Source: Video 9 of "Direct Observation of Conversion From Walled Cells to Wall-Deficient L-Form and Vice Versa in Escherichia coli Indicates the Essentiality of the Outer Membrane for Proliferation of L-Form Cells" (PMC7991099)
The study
The authors use a microfluidic device to film Escherichia coli switching between the walled rod form and the wall-deficient L-form, and test what the outer membrane does in this.

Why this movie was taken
It tests a drug against outer membrane synthesis. Wild-type cells (BW25113) are trapped under a 0.7 µm ceiling in hypertonic, high-Mg2+ NB/MSM medium under anaerobic conditions. Penicillin G (PenG), which inhibits peptidoglycan cross-linking, is present from time 0 to induce the L-form. CHIR-090, an inhibitor of LpxC (lipopolysaccharide synthesis), is added 5 h later; the label changes from −CHIR-090 to +CHIR-090. Single panel, phase contrast, no fluorescent marker. Dark square-like structures are braces of the device plate, according to the paper. One frame every 10 min; printed clock (h:min) runs 00:00 to 10:00. Scale bar 5 µm.

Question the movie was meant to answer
How do PenG-treated cells look and behave before and after CHIR-090 is added?

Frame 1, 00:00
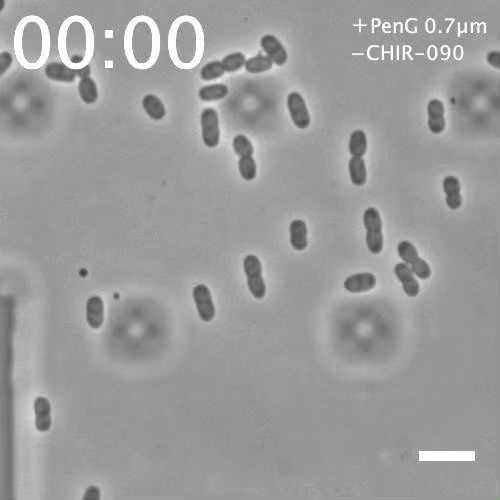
These E. coli are still walled rods at the moment penicillin G arrives, and many were caught in the middle of dividing. Most are short, round-ended cells about 2.5–4 µm long, and several have a waist at mid-cell or sit as end-to-end pairs, so septal wall synthesis was active until now. They look evenly dense in phase contrast, which suggests intact, full cytoplasm, and none has yet bulged or lysed. They also look rather wide, at about 1.5 µm, probably because the 0.7 µm ceiling is lower than a normal cell's diameter and flattens them.

The envelope has three layers: the inner membrane, a thin peptidoglycan mesh that sets rod shape and bears turgor, and an outer membrane with lipopolysaccharide (LPS) on its outer face. Penicillin G blocks the transpeptidases that cross-link new peptidoglycan, while hydrolases keep cutting the old mesh. In ordinary medium such cells usually burst; here the hypertonic medium lowers turgor and Mg2+ bridges neighbouring LPS molecules, so wall-deficient cells may survive and grow as L-forms.

The experiment then asks what the outer membrane contributes. CHIR-090 inhibits LpxC, the committed step of lipid A synthesis, so its later addition should starve a growing outer membrane of new LPS. For now, the label reads −CHIR-090.

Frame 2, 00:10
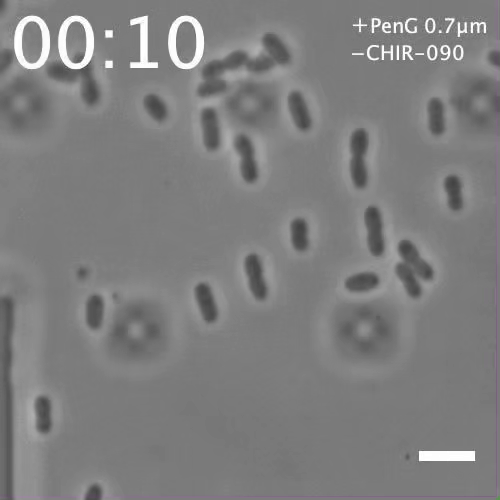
The cells are still growing as rods ten minutes into penicillin G, so the drug has not yet cost them their wall-defined shape. Several are roughly a tenth longer (one near the upper brace goes from about 3.5 to 3.9 µm) while their width barely changes. Slight defocus blurs the edges and accounts for part of this, but it should widen cells as much as lengthen them, so some real elongation is likely.

Metabolism and membrane synthesis therefore probably continue, and the existing peptidoglycan still channels growth along the long axis. Either cross-linking is not yet fully blocked, or hydrolases have not cut enough of the mesh for it to give way. No cell has bulged, lysed or visibly paled.

The paired cells remain joined and none has clearly separated. Their waists look shallower, but with this focus I would not claim that constriction has stalled or reversed.

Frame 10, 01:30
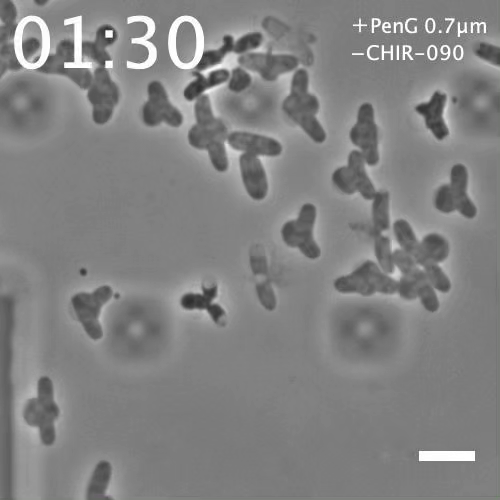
Penicillin has now broken the rod wall, most often near mid-cell. The cells kept elongating for about an hour (one near the upper brace grew from 4 to about 6 µm by 01:10), and some pairs finished constricting and hinged apart, so division had not stopped everywhere. The first three cells gave way by 01:10, many had bulged sideways by 01:20, and the bulges then enlarged while the two rod arms kept their shape and often splayed apart. The old polar and side wall therefore still holds. The weak point is probably the division site, where hydrolases cut the mesh but penicillin-blocked septal transpeptidases cannot repair it; growing membrane and turgor then push through.

Not every cell survives this. One cell below centre had a small bleb at mid-cell at 01:20 and is now a pale ghost with spilled material beside it, so it lysed; a rod farther right has also paled at its middle and spilled material. Two of the first three cells to bulge have become dark and crumpled, one with pale gaps at its ends from 01:10; probably their cytoplasm shrank from the envelope after turgor was lost. All this precedes CHIR-090.

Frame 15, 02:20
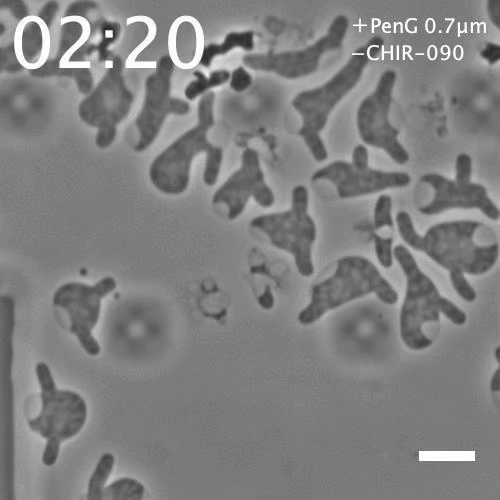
The survivors are now growing as wall-deficient bodies. New membrane and cytoplasm go mainly into the bulges, which spread flat under the ceiling; one at the right widened from about 2.6 to over 6 µm. Most rod arms remain narrow, probably because old peptidoglycan still encases them.

The two membranes also seem to be parting. Many growing cells have a pale pocket up to about 2 µm across at the bulge's edge, where the cytoplasm is scooped inward but a thin outline continues outside it. This is probably swollen periplasm between inner and outer membrane, although phase contrast cannot name the membranes; a vacuole inside the cytoplasm is less likely. Outer membrane may be growing faster than inner membrane, no longer held close by an intact wall. Notches show by 02:00 and clear pockets by 02:10, but intervening defocus hides their onset.

Two dark, crumpled cells became ghosts by 02:00, so they were dying, and a bulge-free rod near the upper brace also lysed.

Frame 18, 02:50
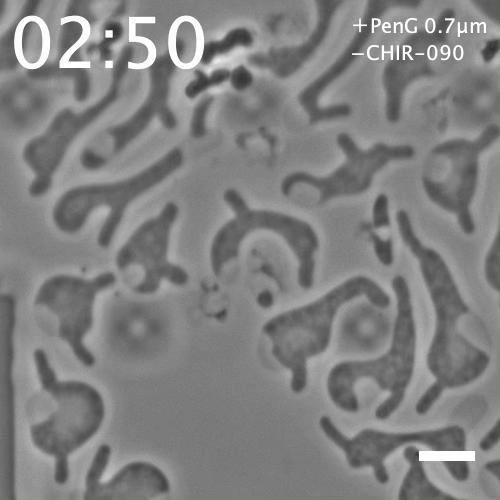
The survivors keep growing and now behave as soft, deformable bodies. A nearly stationary cell beside the left brace widened from about 5.5 to 6.5 µm, pocket included. Elsewhere the cells are carried past ghosts that stay put, fastest in the last ten minutes, probably pushed by growing neighbours or medium flow. They stretch and bend as they go: one arches around a ghost, another curves around a brace. Their rod arms stay narrow, so old wall probably persists there.

One forked cell lost an arm by 02:40; the fragment stayed behind, still dense, as the body moved on. The break runs beside the pocket at its fork, where the cytoplasm had thinned to a stalk by 02:30, and a pale, faintly outlined space still lies beyond the body's new tip at 02:50. The cytoplasm therefore parted while an outer layer seems to have stayed, probably helped by pulling.

The pockets persist, some reaching 2.5–3 µm, and one is hooked by cytoplasm, which fits swollen periplasm. Another, at the upper right, now appears ringed by cytoplasm, so an internal vacuole remains possible there. No tracked survivor visibly lyses, still without CHIR-090.

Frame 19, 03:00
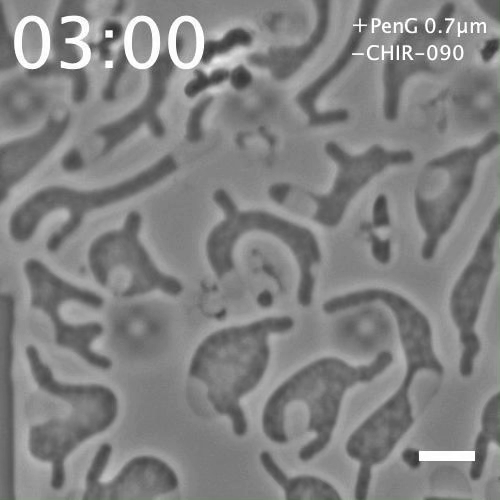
The survivors' cytoplasm is now thinning, in places until it breaks, probably because pockets swell and the cells are pulled sideways. In the cell above centre, the cytoplasm that hooked around a pocket has parted: its dense arm tip lies apart from the body, with a pale pocket and faint outline still between them. An outer boundary that outlasts the cytoplasmic link favours swollen periplasm inside a continuous outer membrane over an internal vacuole, at least in this cell. Whether such a fragment can grow is unknown.

The cells also move faster than before. One on the right was carried several micrometres and its long arm is now bent over a brace; its cytoplasm beside the pocket thinned from about 2 to under 1 µm, although the two lobes remain joined. Its neighbour lost its bend on leaving that brace and became rounder, so these bodies deform and recover readily. Ghosts stay put.

Growth continues: the bulged cell beside the left brace now spans about 8 µm, up from 6.5, including its pocket. No tracked survivor lyses.

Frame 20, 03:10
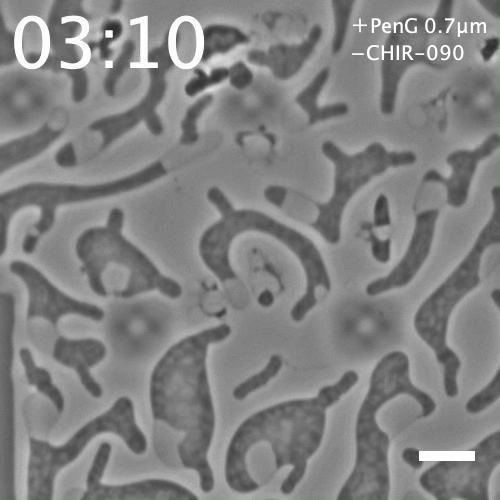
The survivors are now breaking up, as cytoplasm parts across the pockets in several cells within one interval. Beside the left brace, the two-lobed cell loses its narrow bridge and the bulged cell below it sheds an arm, each leaving a pale, outlined pocket between dense pieces. The pieces therefore probably share an outer membrane. Their inner membranes may have pinched off and resealed, although a bridge too thin to see could still join them. Excess membrane and pulling may suffice without a division septum.

At the upper right, the ringed pocket has opened and now spans two cytoplasmic lobes, which weakens the internal-vacuole reading for that cell too.

Some breaks look more complete. The cell bent over the brace has lost its arm, and a rod of similar length lies nearby, probably that arm.

Pockets also sit at arm ends. The pale space left where the forked cell lost its arm is now a sharply outlined sleeve about 5 µm long beyond the cytoplasm. In the arched cell the pocket at one arm's end keeps growing, and the notch in its other arm deepens into a second small one. The pieces stay dense, so this is fragmentation rather than lysis, still without CHIR-090.

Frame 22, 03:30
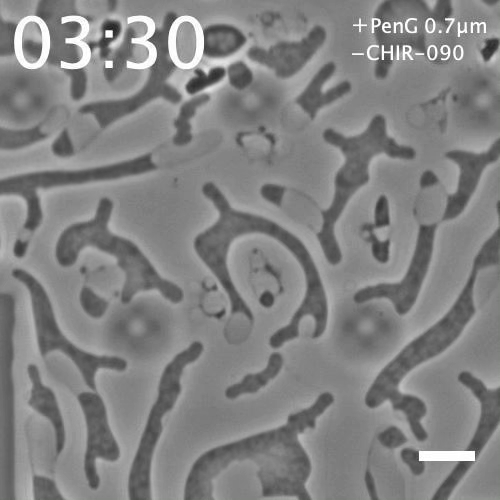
The walls that held the arms in shape are now giving way, while the cytoplasm keeps breaking up. Several smooth arms turn lumpy, including the knobbly arm of the large cell at the bottom and the free rod fragment above it. Residual peptidoglycan has probably been cut in patches, letting membrane push through. The free fragment also lengthens by roughly a tenth, so a severed piece may still grow.

Left of centre, a pocket that was enclosed by cytoplasm enlarges by 03:20, then opens by 03:30, leaving an arch and a separate dense piece beyond pale space. At the lower right, a hooked arm leaves a fragment at the edge of an outlined pocket, and at the upper right a small cap has parted from its neighbour across the pocket.

Wide bodies also become narrow: one slimmed from about 5 to 2.5 µm in ten minutes as it extended out of view. That is too fast for growth alone, so pulling or flow probably redistributed its contents. CHIR-090 is still absent.

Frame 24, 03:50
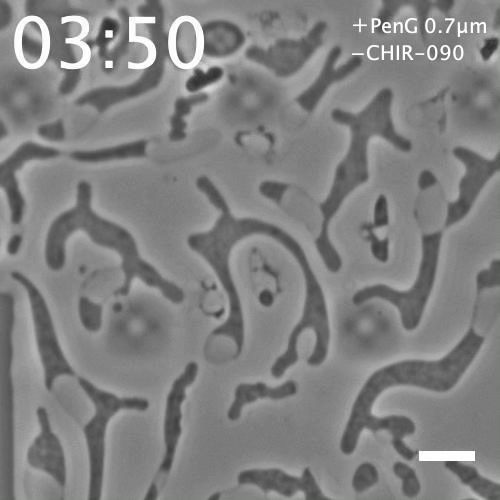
The survivors' cytoplasm keeps dividing, and one break now happens without a pocket. In the long arm at the upper left, the sleeved tip barely moves while the body is drawn away. The stretch between them thins by 03:40 and necks to a thread, or parts, by 03:50. Pulling alone probably suffices there, with wall-poor membrane collapsing around a narrowing core rather than building a septum.

Elsewhere pockets still matter. At the lower right, a thick body parts across its pocket after 03:40, leaving an outline between the halves. Beside the left brace, a cytoplasmic bridge about 1.5 µm wide shrinks almost to a point. Below it, however, a piece that looked nearly severed is broadly continuous by 03:40, so either a thin bridge had stayed open and refilled or the inner membranes fused again.

The arched cell's two pockets enlarge as its arms lengthen. The knobbly free fragment bends sharply, fitting patchy wall loss, and it is now about 7 µm long, so a severed piece still grows. An angular fragment at the lower right rounds up. CHIR-090 is still absent.

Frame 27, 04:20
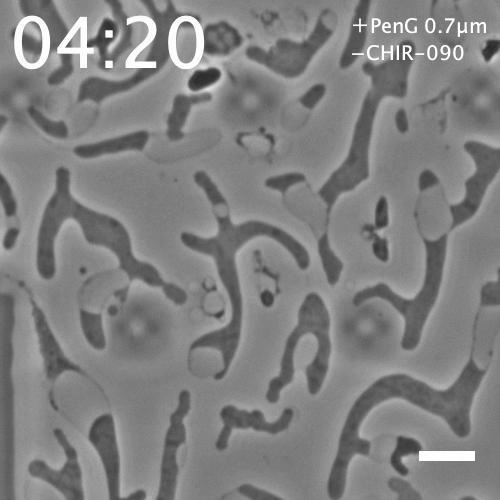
The survivors now split by simple thinning as well as across pockets, and several breaks look complete. By 04:00 the arched cell's long arm has parted, leaving clear medium between two quickly rounded ends and no bridging outline. The sleeved arm at the upper left likewise ends the doubt about its thread and separates. At the upper right, an arm is shed as its cell is drawn away. Both membranes probably pinch and reseal here without a septum, helped by pulling and wall loss.

Some fragments stay active: the arched cell's freed piece stays dense while its pocket enlarges, and a small one at the upper left stretches from about 2.5 to 4 µm, through growth or pulling.

Others may be failing. Beside the left brace, the pocket widens to about 5 µm, and by 04:20 the cytoplasm above it has become narrow, ragged and granular with a beaded tail. The hooked fragment at the lower right has darkened, probably condensing. This decline precedes CHIR-090, so it must not be blamed on it.

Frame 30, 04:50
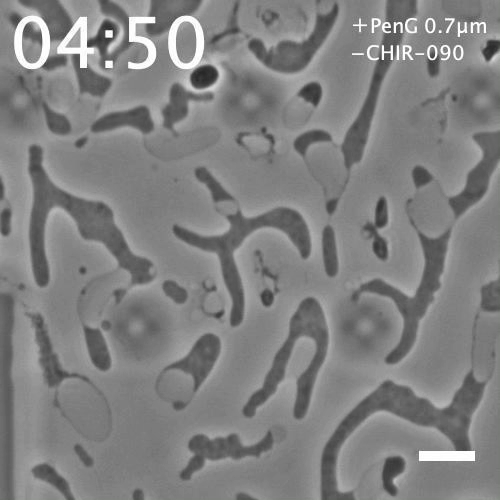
The survivors keep multiplying by pinching off dense pieces, and the pale outer compartment can now be seen parting too. Beside the left brace, the ragged cell's pocket loses its lower dense partner by 04:30, then closes and rounds into a smooth oval about 5 by 6 µm. An outline that reseals without cytoplasm probably represents outer membrane behaving as a fluid sheet; the cytoplasm above it becomes more ragged, so that cell is likely dying.

Simple thinning continues. The arched cell's long stalk narrows by 04:30 and has parted by 04:40; the freed lobe contracts into a compact body that keeps its pocket, as if membrane tension were released. The left forked cell sheds an arm tip, the sleeved arm drops a fragment about 1 µm long, and a rod leaves the pocketed cell above centre.

Wall loss probably also advances: one right-hand cell's edge becomes beaded. Fragments can be viable: the knobbly free one grows from about 11 to 14 µm² in this half hour, more than double its footprint at 03:10. For the smallest pieces growth is not shown, still without CHIR-090.

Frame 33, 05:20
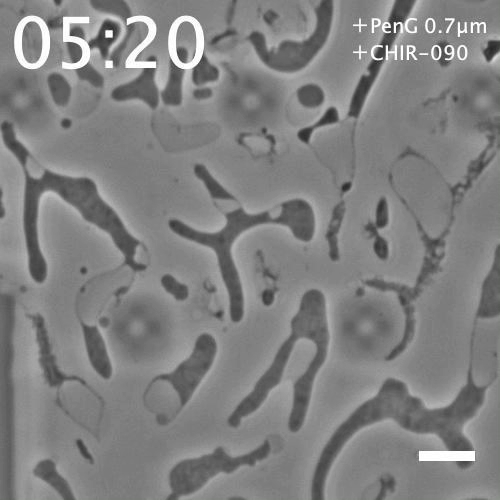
CHIR-090 has now arrived (the label changes by 05:10), but the main collapse came first. At 05:00 the beaded right-hand cell has already turned pale and granular, so it lysed under penicillin alone. Its pocket outline persists and enlarges while the remaining cap disappears, so this outer boundary survives loss of cytoplasm. The dark hooked fragment is also a ghost by 05:00, confirming it was dying.

The many-armed central cell darkens and shrivels by 05:00, then is smooth and wider by 05:20 with a new pocket. It probably leaked and resealed, so shrinkage is not always fatal.

After the label change, the freed rod above centre becomes granular, its parent's cytoplasm darkens, and the empty oval beside the left brace crumples. These resemble earlier deaths, so CHIR-090 cannot yet be blamed. The left forked cell still opens a new pocket, and the knobbly bottom fragment keeps growing, swelling to about 3.5 µm wide with its knobs merging.

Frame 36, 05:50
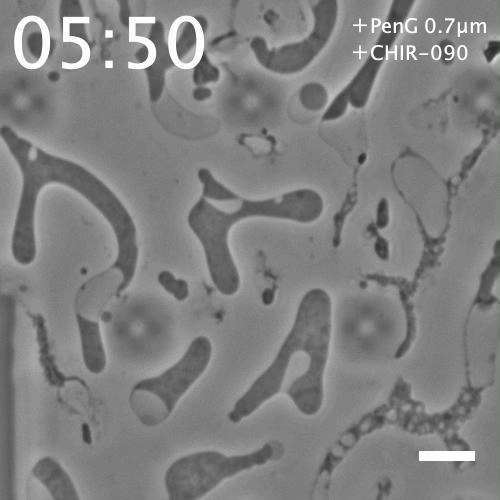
With CHIR-090 present, the survivors' cytoplasm is becoming smoother and thicker, and several outer pockets are shrinking rather than swelling. The central many-armed cell absorbs a roughly 5 µm arm into its body between 05:30 and 05:50 while its footprint grows from about 30 to 37 µm², and the knobbly bottom cell becomes smooth, which fits further wall loss and membrane tension. In the left forked cell, the new tip pocket closes by 05:30 and the junction pocket narrows. Perhaps blocking LPS supply slows outer membrane growth while inner membrane and cytoplasm catch up. In the paper's penicillin-only, high-Mg2+ movie, arms stay and pockets persist or enlarge up to 06:00, so penicillin alone is a weaker explanation, although that is a different field.

The large lower-right cell collapses into foamy debris by 05:30. The dense piece across its pocket stays intact until 05:40, then shrivels by 05:50, so their cytoplasms were probably separate. CHIR-090 cannot be assigned these deaths, which resemble earlier ones.

Other damage reverses: the darkened parent above centre pales and widens, so that darkening was not terminal. Near the top, two lobes become continuous by 05:30, through fusion or a refilled bridge.

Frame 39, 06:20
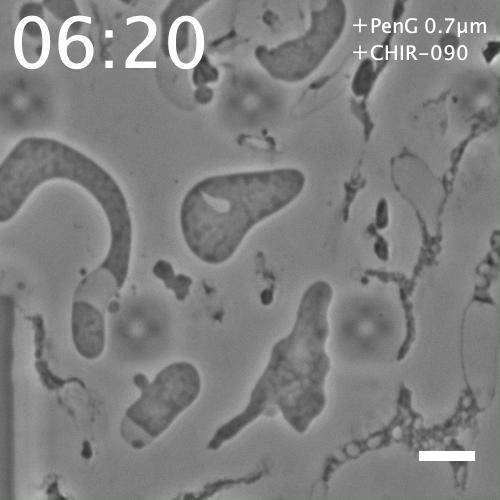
The survivors are losing their arms and becoming broad, smooth bodies, while several others collapse. By 06:20 the central cell has drawn three arms into one rounded triangle, its pocket reduced to a sliver. This is expansion as well as rounding: its footprint, arms included, grows from about 37 µm² at 05:50 to 55 µm² as its cytoplasm pales, so it probably takes up water or flattens faster than it makes cytoplasm. The left forked cell closes its junction pocket by 06:10, then absorbs its knobbed upper arm. Fluid membranes freed from residual wall probably minimise their edge under tension.

That filling can precede failure. In the cell right of centre, the enclosed pocket narrows by 06:00 and is gone by 06:10, when the cytoplasm turns mottled and its edge ragged; by 06:20 it is angular, probably leaking. The swollen bottom cell shrivels to a strand between 06:00 and 06:20, and the round cell near the top and the upper-right pair also shrink.

Outer membrane starved of LPS might no longer accommodate growing cytoplasm and then rupture. This cluster of deaths fits that idea, but penicillin alone killed similarly earlier. The mottling is no proof of damage: broad flat bodies looked as mottled at 02:10–03:10.

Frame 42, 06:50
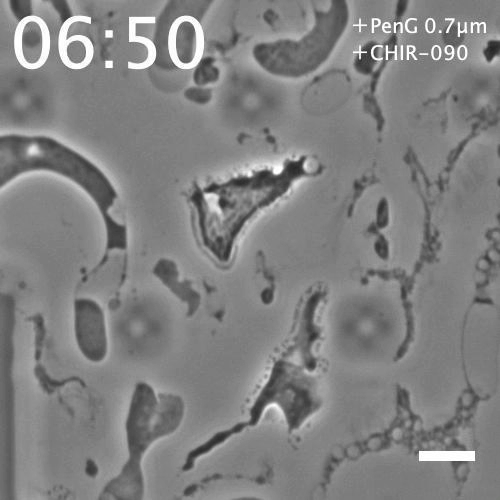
The broad, arm-free cells are now failing by abrupt shrinkage. The central cell fills out further to 06:30, reaching about 59 µm², twice its footprint at 05:20; it turns ragged by 06:40 and is dark and angular at about 38 µm² by 06:50, leaving a thin outline along one side and tiny beads along others. The cell right of centre does the same by 06:30. Probably the inner membrane lost its ion gradients or leaked solutes, water left for the hypertonic medium, and cytoplasm pulled away from outer membrane that partly broke into vesicles.

Both cells were mottled beforehand, but the mottled cell at the top roughens by 06:40 and is smoother again by 06:50, so mottling does not seal a cell's fate.

The left forked cell darkens and thins by 06:30 as new gaps open. The oval piece across its pocket darkens too, then pales and refills by 06:50, so that loss was reversible. The freed lobe that kept its pocket stays whole but turns irregular by 06:30, then necks as it stretches.

These collapses come about 1.5 h after the CHIR-090 label. In the separate movie with CHIR-090 given at 1.5 h, cells likewise turn ragged, dark and angular about an hour later, which favours the drug, although late penicillin damage could still contribute.

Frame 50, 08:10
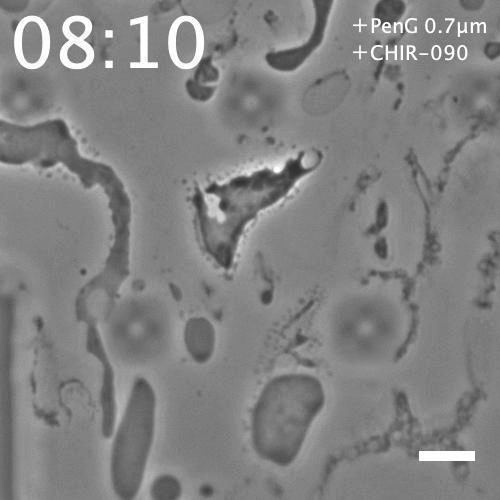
Some collapsed cells are refilling, so abrupt shrinkage under penicillin plus CHIR-090 is not always fatal. The shrivelled cell right of centre doubles its footprint between 07:10 and 07:20, becoming a broad, mottled body of about 35 µm², and is more even by 08:10. It probably resealed its inner membrane and regained solutes and water rather than growing, since its size then hardly changes; one arm stays behind as debris and beads, and its dark lower strand breaks into small bodies that round up and pale. The central cell stays dark and angular.

The left forked cell fills its pocket, turns ragged and granular by 07:20, then smooths and pales while rows of beads remain outside it. Cytoplasm now appears continuous with the former oval piece, which stretches into a thin tail. The beads are probably vesiculated outer membrane, perhaps because LPS supply has stopped, although the contrast cannot identify them.

The freed lobe loses its pale half and becomes a smooth spindle by 07:20, and a lumpy fragment rounds to an oval, fitting loss of residual wall. The top cell roughens again as pale gaps open along its edges by 07:20, smooths from 07:50, then narrows as it is drawn out.

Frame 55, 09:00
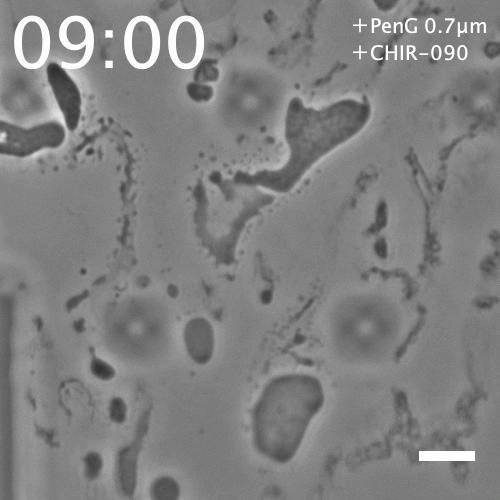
The surviving cytoplasm is now escaping from damaged, beaded envelopes as smooth lobes, although this does not ensure survival. In the left forked cell, a lobe pushes out at the arm's bend by 08:20 while the arm pales, so cytoplasm probably flows into it. By 08:30 the arm is a granular husk; the lobe reaches about 7 µm, then darkens and shrinks by 09:00. The tail breaks into dense pieces that round up, then darken too.

The central cell does the same from its far tip between 08:40 and 09:00, filling its pocket while its old body fades. Its long-lasting collapse was therefore not terminal. Perhaps LPS-starved outer membrane tears and the inner membrane bulges through, but the contrast cannot show which membranes bound the lobes.

Other cells fail: the drawn-out top cell becomes a ghost by 08:30, and the smooth spindle collapses by 08:50, then turns granular. The mottled cell and small oval below centre stay intact without obvious growth, so death is uneven and may still owe much to penicillin.

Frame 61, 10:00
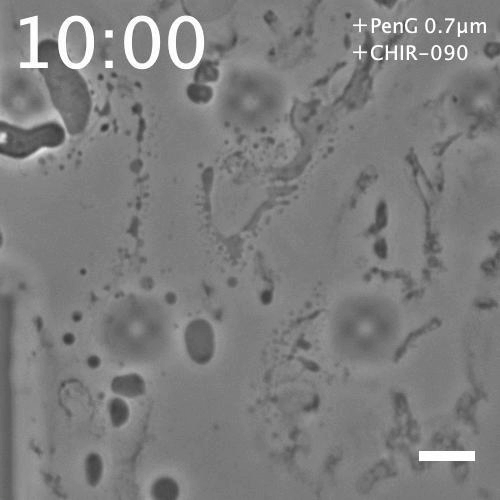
The surviving bodies now mostly lyse, and escape from a damaged envelope only delayed the central cell's death. Its new lobe turns ragged and granular by 09:10, then fades into a ghost. The large mottled cell below centre looks intact until 09:20, has shrunk to a ragged remnant by 09:30 and ends as scattered debris, so its failure was abrupt.

Others recover: the left forked cell's darkened lobe refills by 09:10 to roughly 3.5 µm wide, and a darkened tail piece rounds up, then widens. The inner membrane probably resealed and regained water. The small oval barely changes, so intactness here is not growth.

Remnants become beads and fine side projections by 09:30, probably membrane tubules and vesicles. After CHIR-090, pockets generally gave way to smooth lobes and beaded remains, which fits halted outer membrane supply. In the paper's penicillin-only movie at the same ceiling height, some cells also end as debris, but many long or branched dense cells are still moving through at 10:00. That makes a contribution of CHIR-090 to these late deaths likely, although the two fields are separate experiments and no single death can be assigned to it.

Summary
Penicillin G blocks peptidoglycan cross-linking while hydrolases probably keep cutting the mesh. The rods elongated for about an hour, then bulged near mid-cell from 01:10. Hypertonic, Mg2+-rich medium probably let survivors keep growing as flat, wall-deficient bodies with rod-like arms, although some lysed by 01:30. From about 02:00, pale pockets opened beside the cytoplasm, probably swollen periplasm under an overgrowing outer membrane. From 02:40 to 04:50, cytoplasm parted across pockets or by simple thinning, helped by pulling, and shed dense fragments, one of which more than doubled its footprint. E. coli L-forms can divide like this without FtsZ and with medium flow almost stopped (PMC11589767). By 05:00, before the CHIR-090 label, more cells had lysed.

After CHIR-090 (label by 05:10), which should cut LPS supply, several survivors lost their arms, filled their pockets and swelled, becoming broad and smooth by 06:20; the central cell doubled its footprint by 06:30. Many then shrank abruptly. Some refilled, one after hours, and smooth lobes escaped from beaded envelopes at 08:20–09:00. By 10:00 most large bodies were ghosts or debris; a few dense cells and fragments remained.

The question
Largely answered as a description. Before CHIR-090, PenG-treated cells bulge (01:30), expand with pockets and narrow arms (02:50), and branch, stretch and pinch off pieces (03:10–04:50; see 04:20), with some lysis. After it, survivors become smoother and broader with smaller pockets (05:50–06:20), shed few new pieces, and increasingly shrink and lyse (06:50–10:00), though some recover. This fits an outer membrane that needs LPS to expand, deform and divide with the cell.

The paper's other movies support a drug effect. In penicillin-only fields at the same 0.7 µm height, arms and pockets persist, and long, branched cells are still moving at 10:00 despite some lysis. Dense cytoplasm cover fell by about two fifths there between 04:00–05:00 and 09:00–10:00, against about three quarters here, after similar losses from 03:00 to 05:00. CHIR-090 given at 1.5 h brings the same ragged, dark collapse about an hour later. Cause is still not fully settled: these are separate, single fields that cells drift through, lysis and small debris also occur under penicillin alone, and phase contrast cannot identify the membranes.

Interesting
First, shrunken cells can refill: the cell right of centre collapsed by 06:30 and doubled its footprint between 07:10 and 07:20, then did not grow before bursting at 09:30. The inner membrane may reseal and regain its gradients. I am confident of the reversal, less so of the mechanism. A membrane-potential dye with propidium iodide would test it.

Second, cytoplasm broke across pockets while one pale outline still spanned the pieces (02:50–03:10), and an empty pocket rounded into a closed oval (04:30–04:50). Inner and outer membranes may divide separately, the outer one resealing as a fluid sheet. Moderately sure; image labelled outer membrane and periplasm, and bleach cytoplasmic GFP in one piece to test continuity.

Third, lobes left beaded husks after CHIR-090 (08:20–09:00). The inner membrane may escape through torn, LPS-starved outer membrane. This is tentative, since small beads also accumulate under penicillin alone. Two-colour membrane labels, a penicillin-only control run in the same device and a CHIR-090-resistant LpxC would test it.

